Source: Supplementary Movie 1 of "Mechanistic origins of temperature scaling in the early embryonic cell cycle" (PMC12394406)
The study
The authors fertilize eggs of ectothermic animals, film them in a temperature-controlled chamber at different temperatures, and ask how the timing of early development depends on temperature. They combine this with mathematical models and frog egg extracts.

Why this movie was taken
It is one of the recordings of Xenopus laevis used to time early developmental events by eye; this one is at 21 °C. Several fertilized eggs lie in a single field and are seen from outside by ordinary colour time-lapse imaging. No fluorescent marker, genetic change or drug treatment is described. The embryos are opaque, so only their surface can be followed. The paper does not explain the red background. The printed clock gives hours:minutes:seconds post-fertilization (hpf), from 00:00:50 to 02:45:50; with about 200 frames, that is roughly 50 s per frame (calculated, not stated). Playback is 10 frames per second. No scale bar is visible in the first and last frames.

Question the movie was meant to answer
What visible changes occur in each egg after fertilization at this temperature, when do they occur, and how does their timing compare between embryos?

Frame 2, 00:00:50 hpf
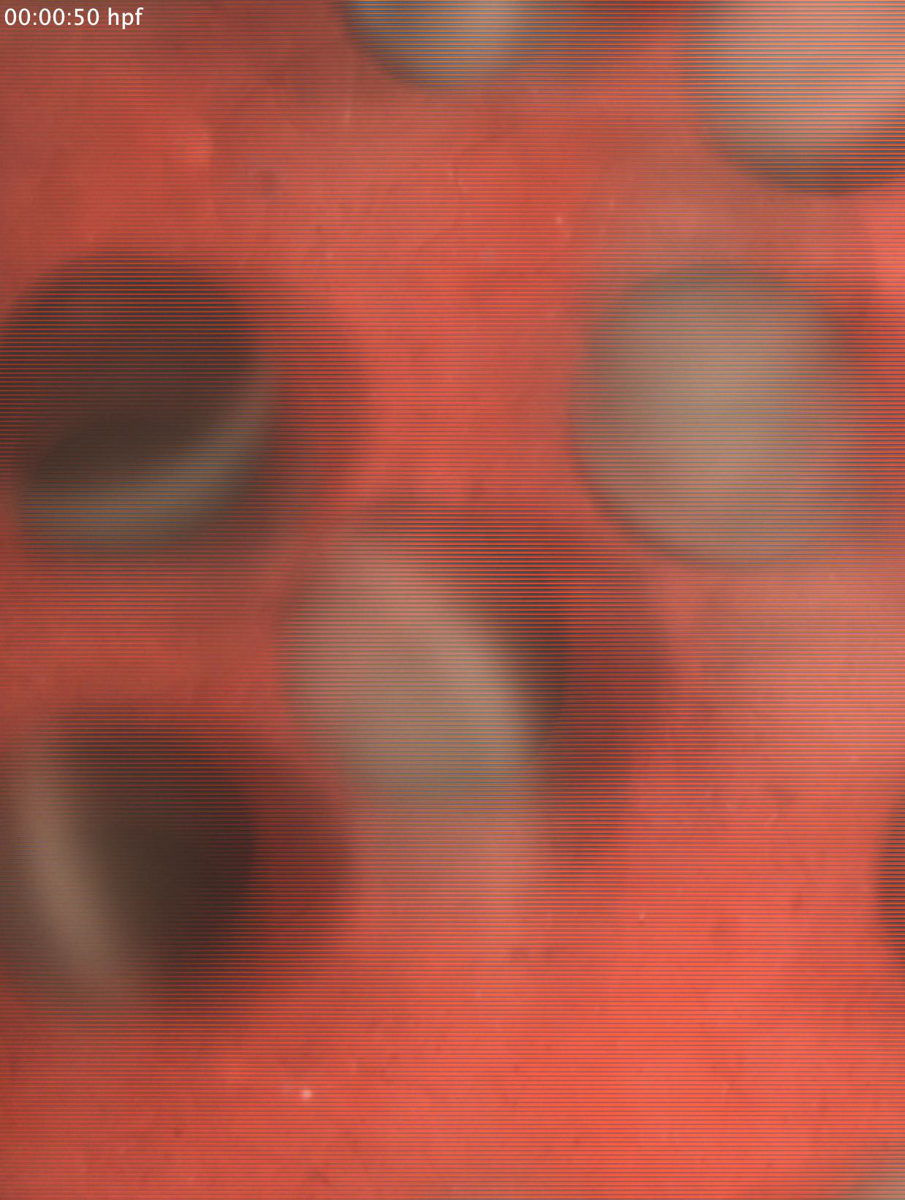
Each Xenopus egg is a single giant cell, well over a millimetre across, built along one axis: a melanin-pigmented animal hemisphere, where the sperm enters and the nucleus lies, and a pale, dense vegetal hemisphere packed with yolk. In this species, sperm entry triggers a calcium wave that releases the egg from meiotic arrest and drives cortical granule exocytosis. The vitelline envelope then lifts off, and the freed egg turns heavy yolk downward. A long first cell cycle follows, in which the pronuclei meet and the Cdk1–cyclin B oscillator reaches mitosis, then short, nearly synchronous cleavages without growth. Because the yolky cytoplasm is opaque, the experiment reads this clock from the surface, through pigment movements and furrows, asking how fast it runs at 21 °C.

Less than a minute after fertilization, the eggs still lie at random orientations: two on the left show mostly pigmented hemisphere with a pale vegetal crescent, the central one is tipped to show mainly yolk with pigment along one side, and one on the right presents an almost entirely pale face. So the eggs have not yet righted themselves, probably because their envelopes still hold them. No furrow is visible, as expected for one-cell eggs, though blur would hide fine cortical changes.

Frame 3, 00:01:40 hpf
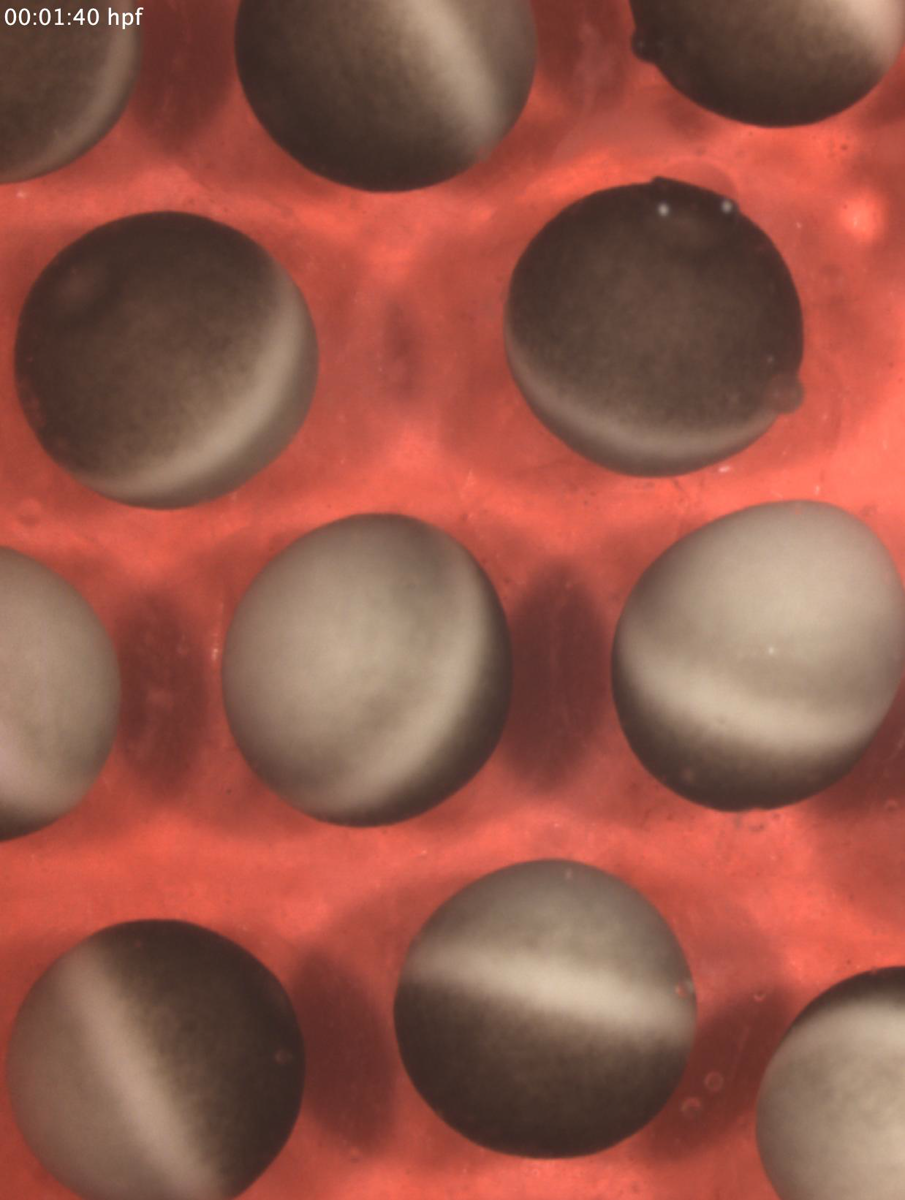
The eggs are still waiting to be freed from their envelopes. The field was moved and refocused between these two frames, so the eggs cannot be matched to those described before, and the apparent turning and sharpening are not biological. The sharper view does support the first note. Neighbouring eggs point their animal poles in different directions: some show mostly pigment, others mostly yolk, and several lie on their sides with the animal–vegetal boundary running across the visible face. Gravity has therefore not yet turned the dense vegetal yolk downward.

In other work on Xenopus, the activating calcium wave takes several minutes to cross so large a cell, and cortical granule release and envelope lifting follow it. At 1 min 40 s the wave may be only starting, or not yet begun; nothing here reports calcium. The pigment still spreads smoothly to a broad, soft-edged boundary, with no obvious contraction toward the animal pole and no furrow, consistent with a one-cell stage before visible cortical responses.

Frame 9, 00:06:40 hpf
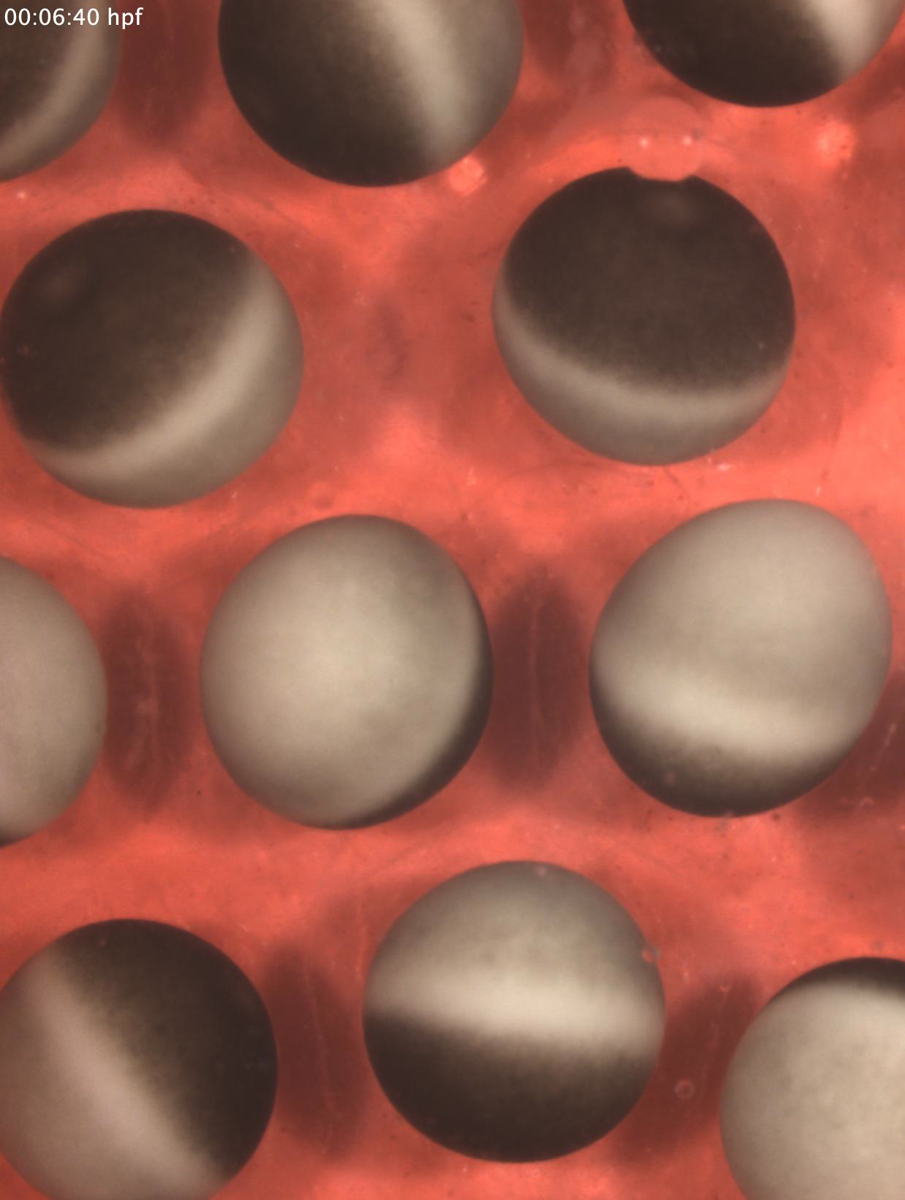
The eggs have begun the activation contraction: the animal cortex tightens toward its pole, drawing its melanin granules with it. In nearly every egg whose boundary is visible, pigment retreats and the pale zone widens, while the remaining cap looks darker. The retreat is slight until about 5 min, then clear by 5 min 50 s and stronger by 6 min 40 s, at similar times in neighbouring eggs.

Gravity-driven righting would bring pigment into view in the eggs showing mostly yolk, yet the central egg's dark margin narrows instead. The eggs also keep their different tilts, so they are still not free to turn.

In other work on Xenopus, the fertilization calcium wave triggers this contraction through cortical actin and myosin, and the contraction later relaxes. Its near-synchrony here probably reflects simultaneous fertilization, with calcium having spread across much of each egg. This response belongs to egg activation, well before first mitosis.

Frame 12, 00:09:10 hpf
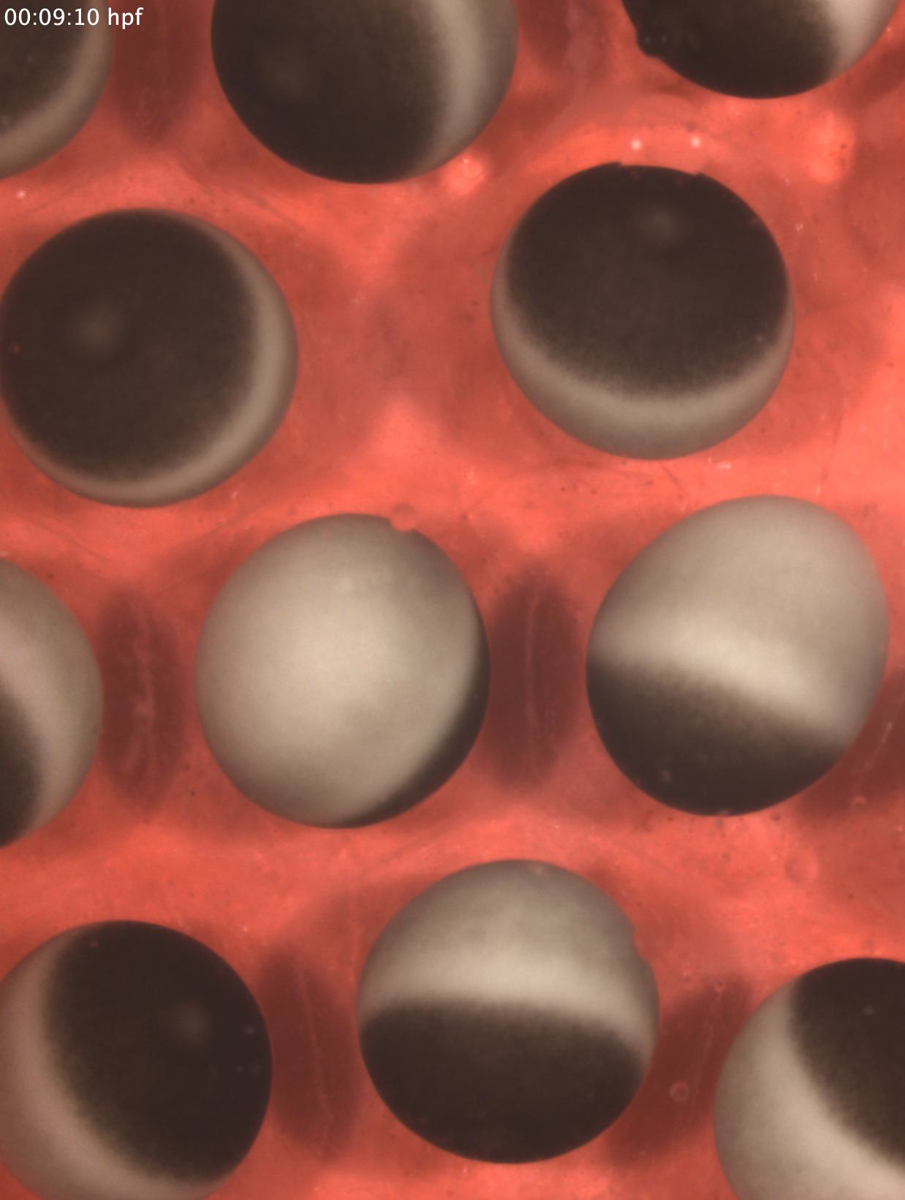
The eggs are now righting themselves: gravity pulls the dense vegetal yolk down and swings the animal pole up toward the viewer. The egg at the lower right goes from a thin pigmented edge to a broad dark cap. In the upper-left egg, a pale spot in the pigment, probably the maturation spot marking the meiotic spindle site, travels inward together with the cap. Spot and boundary moving together points to whole-egg rotation rather than pigment spreading as the contraction relaxes. The caps remain compact, and in the upper-right egg the cap even narrows, so the contraction persists.

Turning is slight at 7 min 30 s and faster by 8 min 20 s, but uneven: the central egg, still mostly yolk-up, has barely turned. Gravity gives little torque to a nearly inverted egg, or its envelope may still hold it. Freedom to rotate implies that cortical granule contents have lifted the envelopes, though the lifting itself is not resolved here. This makes successful activation likely in most eggs.

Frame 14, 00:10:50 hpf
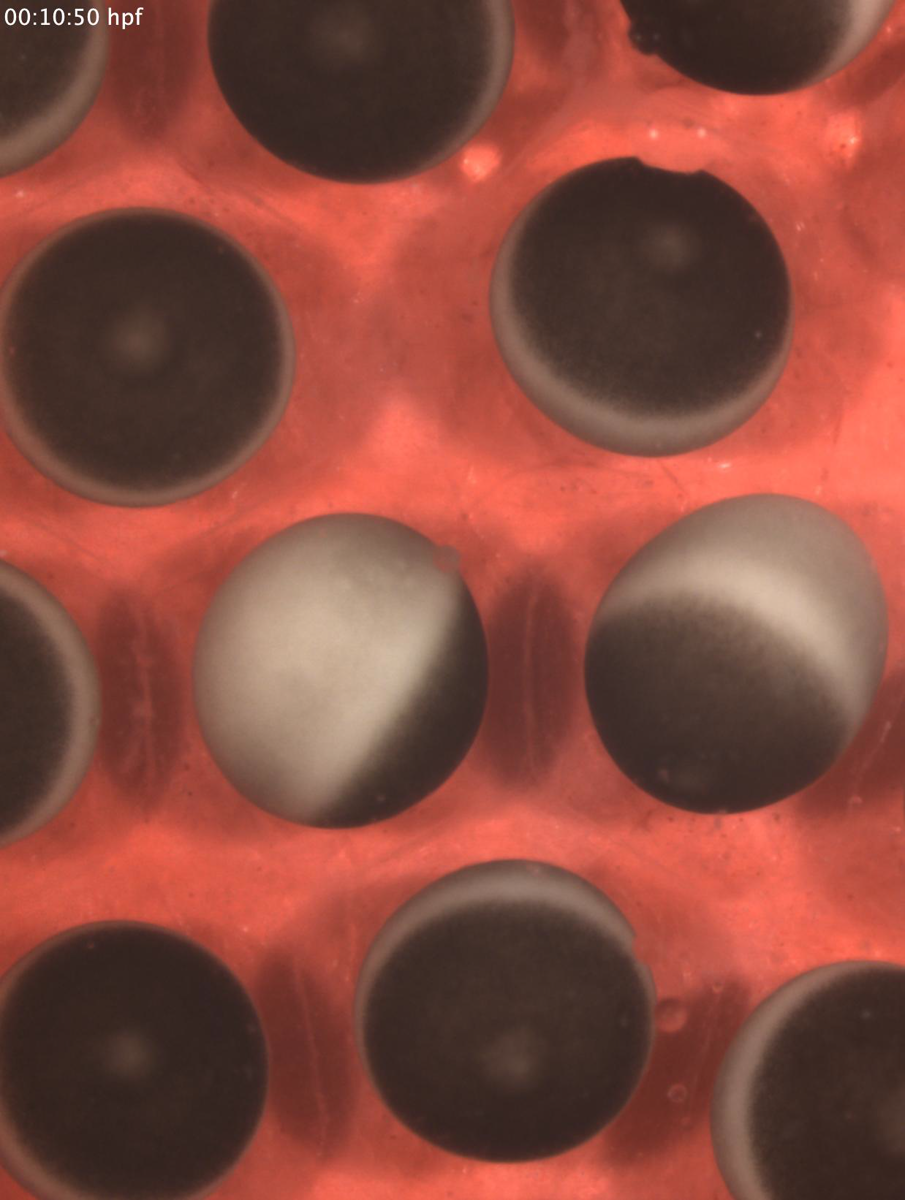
Gravity is bringing most of the eggs upright, animal pole toward the viewer, and the laggards have now joined in. In the left egg of the second row and the lower-left egg, the pale spot reaches the middle of the dark cap. Its arrival there supports its identity as the maturation spot at the animal pole. The bottom-middle egg swings from half-pigmented to nearly all dark, its spot coming into view from the edge, so this is whole-egg rotation and says little about whether the cap has relaxed.

The central egg scarcely moves until 10 min, then turns rapidly by 10 min 50 s. It is therefore now free to turn, either because its envelope released late or because torque grew as it tipped away from inversion. The second-row right egg turns only slightly and remains tilted, perhaps from residual friction. The spread in righting times thus probably reflects starting tilt and envelope release more than differences in cell-cycle timing.

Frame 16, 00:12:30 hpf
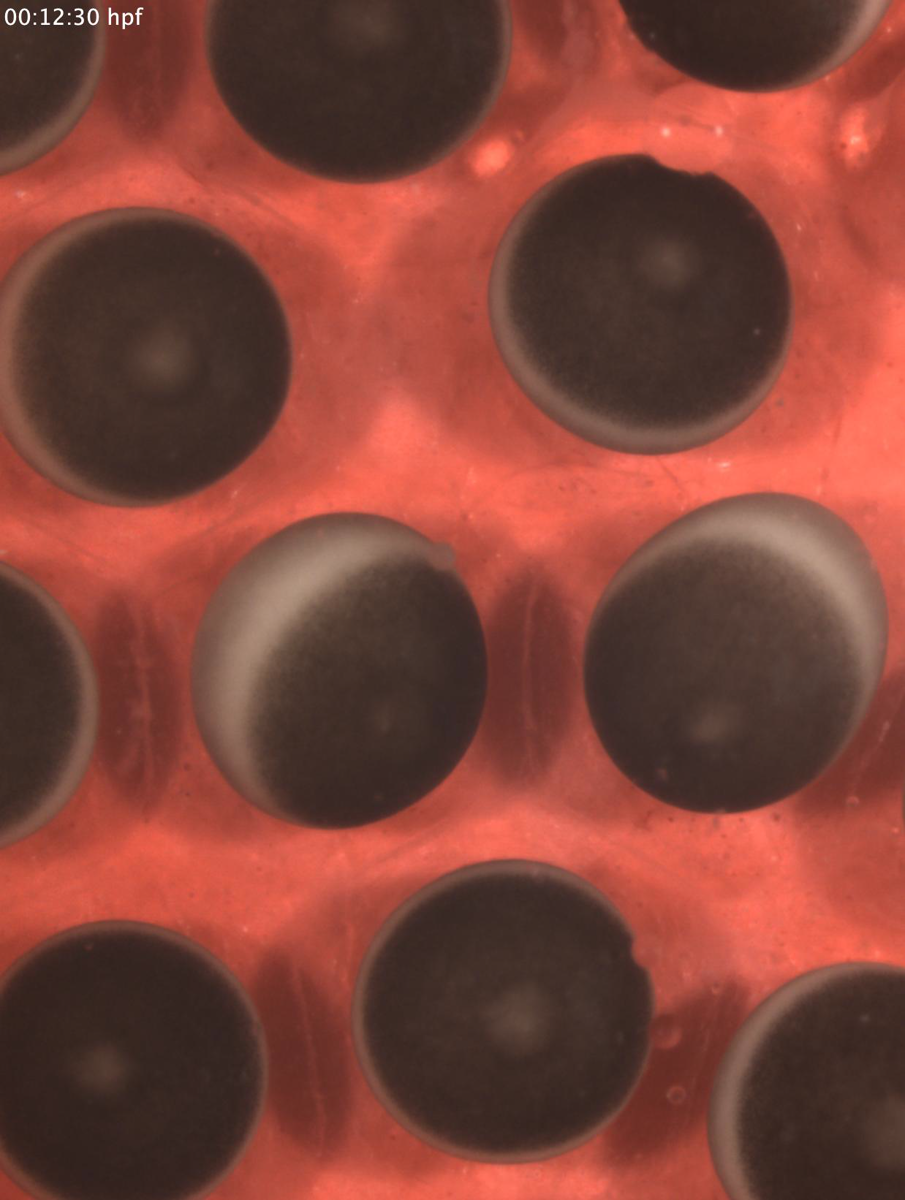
Gravity now brings the last yolk-up egg round. The central egg swings from mostly yolk to mostly pigment in 100 s, and its maturation spot comes into view as the boundary retreats across it, so its envelope no longer holds it. Its right-hand neighbour turns similarly, its spot moving inward from the edge, while the bottom-middle egg comes nearly upright. The second-row right egg still creeps, so its residual drag probably persists.

Two eggs that had looked upright move on: in the second-row left egg the spot passes the middle and a pale crescent widens on one side, and the lower-left egg's spot also drifts off centre. At this scale viscosity should damp inertial overshoot, so more likely the yolk is resettling inside, the mass axis differs slightly from the pigment axis, or surrounding jelly is pulling. It is too early for cortical rotation, which in other work comes midway through the first cycle. No furrow has formed.

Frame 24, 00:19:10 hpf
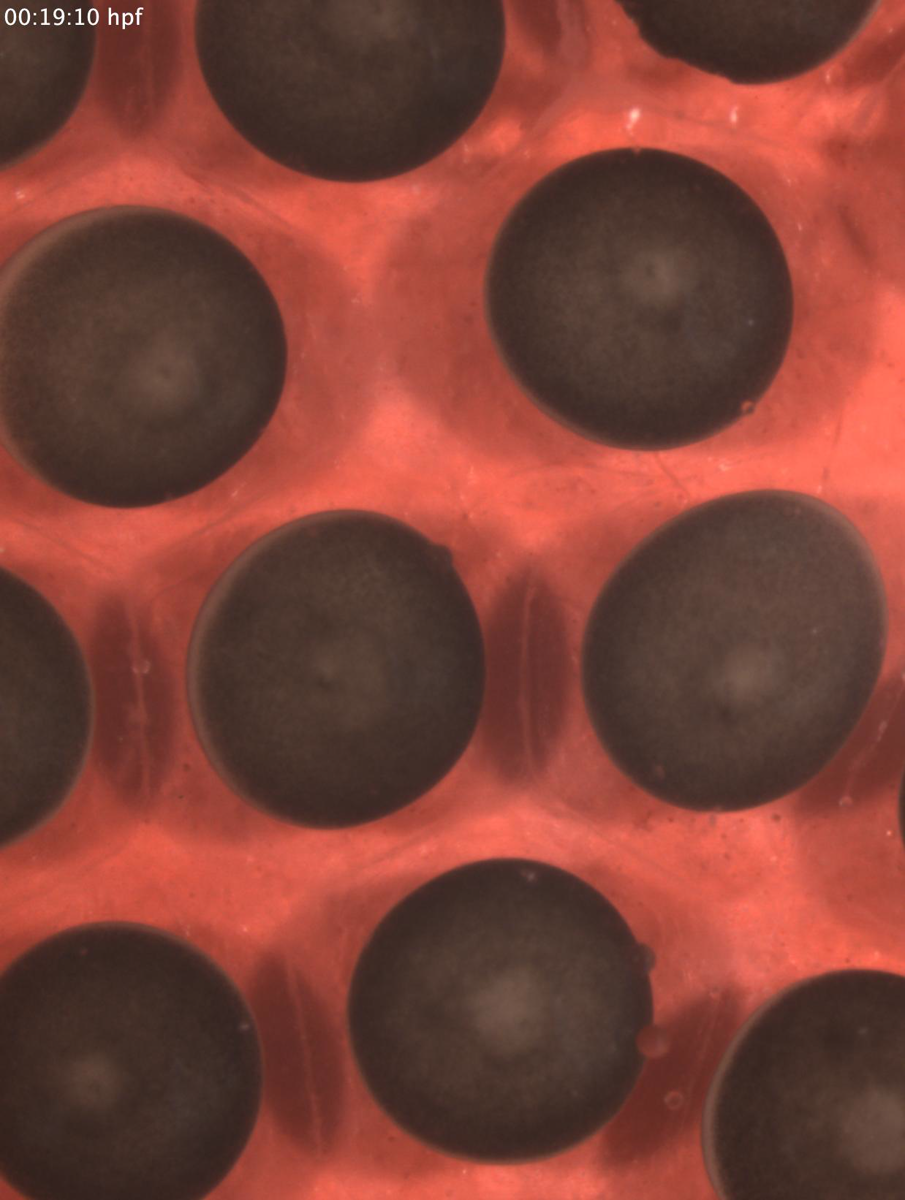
The eggs now relax from the activation contraction, and the animal cortex spreads back out, carrying its melanin toward the equator. The second-row right and bottom-middle eggs show this best: their maturation spots barely move, yet their pale rims disappear all round, which rotation alone could not do. Rims thin from about 13 to 16 minutes, and the caps then turn paler and more granular, as expected if the same pigment covers more area. The timing is similar among neighbours, supporting a shared activation clock, though slivers of pale rim persist in the second-row left and lower-right eggs.

The central egg and its right-hand neighbour combine relaxation with the end of righting, their spots moving inward. The second-row right egg's earlier crescent therefore owed more to contraction than to residual tilt.

A tiny dark point appears within the spot in the second-row left, second-row right and central eggs, possibly marking second polar body extrusion, which in other work occurs around this time. No furrow has formed.

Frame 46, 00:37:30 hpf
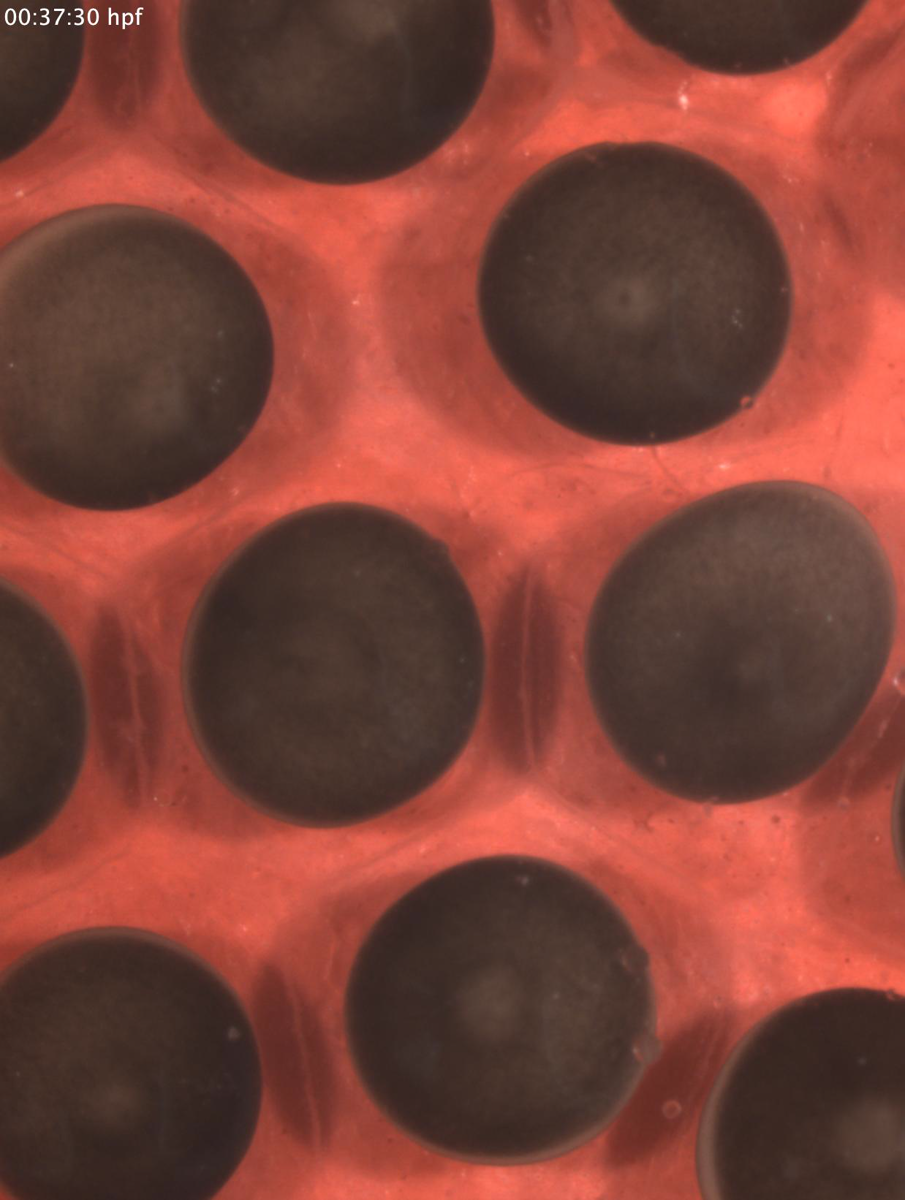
The eggs are in the long interphase of the first cell cycle, and their surfaces are quiet: no furrow forms, and no broad pale rim returns to suggest a second contraction. In other work on Xenopus, this is when the sperm aster grows through the yolky cytoplasm, the pronuclei meet and DNA replicates, all hidden here by opacity.

The visible change is slow remodelling of the animal cortex. The maturation spots lose contrast gradually, strongly in the central egg and its right-hand neighbour but less in the bottom-middle and lower-right eggs, as if melanin granules are refilling the cleared patch at different rates. In the right-hand neighbour a small dark patch beside the spot is distinct by about 22 min and grows more diffuse as the spot fades; it could be pigment gathered at the sperm entry site, though local pigment reorganisation is as plausible. The second-row right egg's spot drifts toward its centre and keeps a dark dot, possibly the second polar body or its pit. Such small drift fits late settling better than a cell-cycle event.

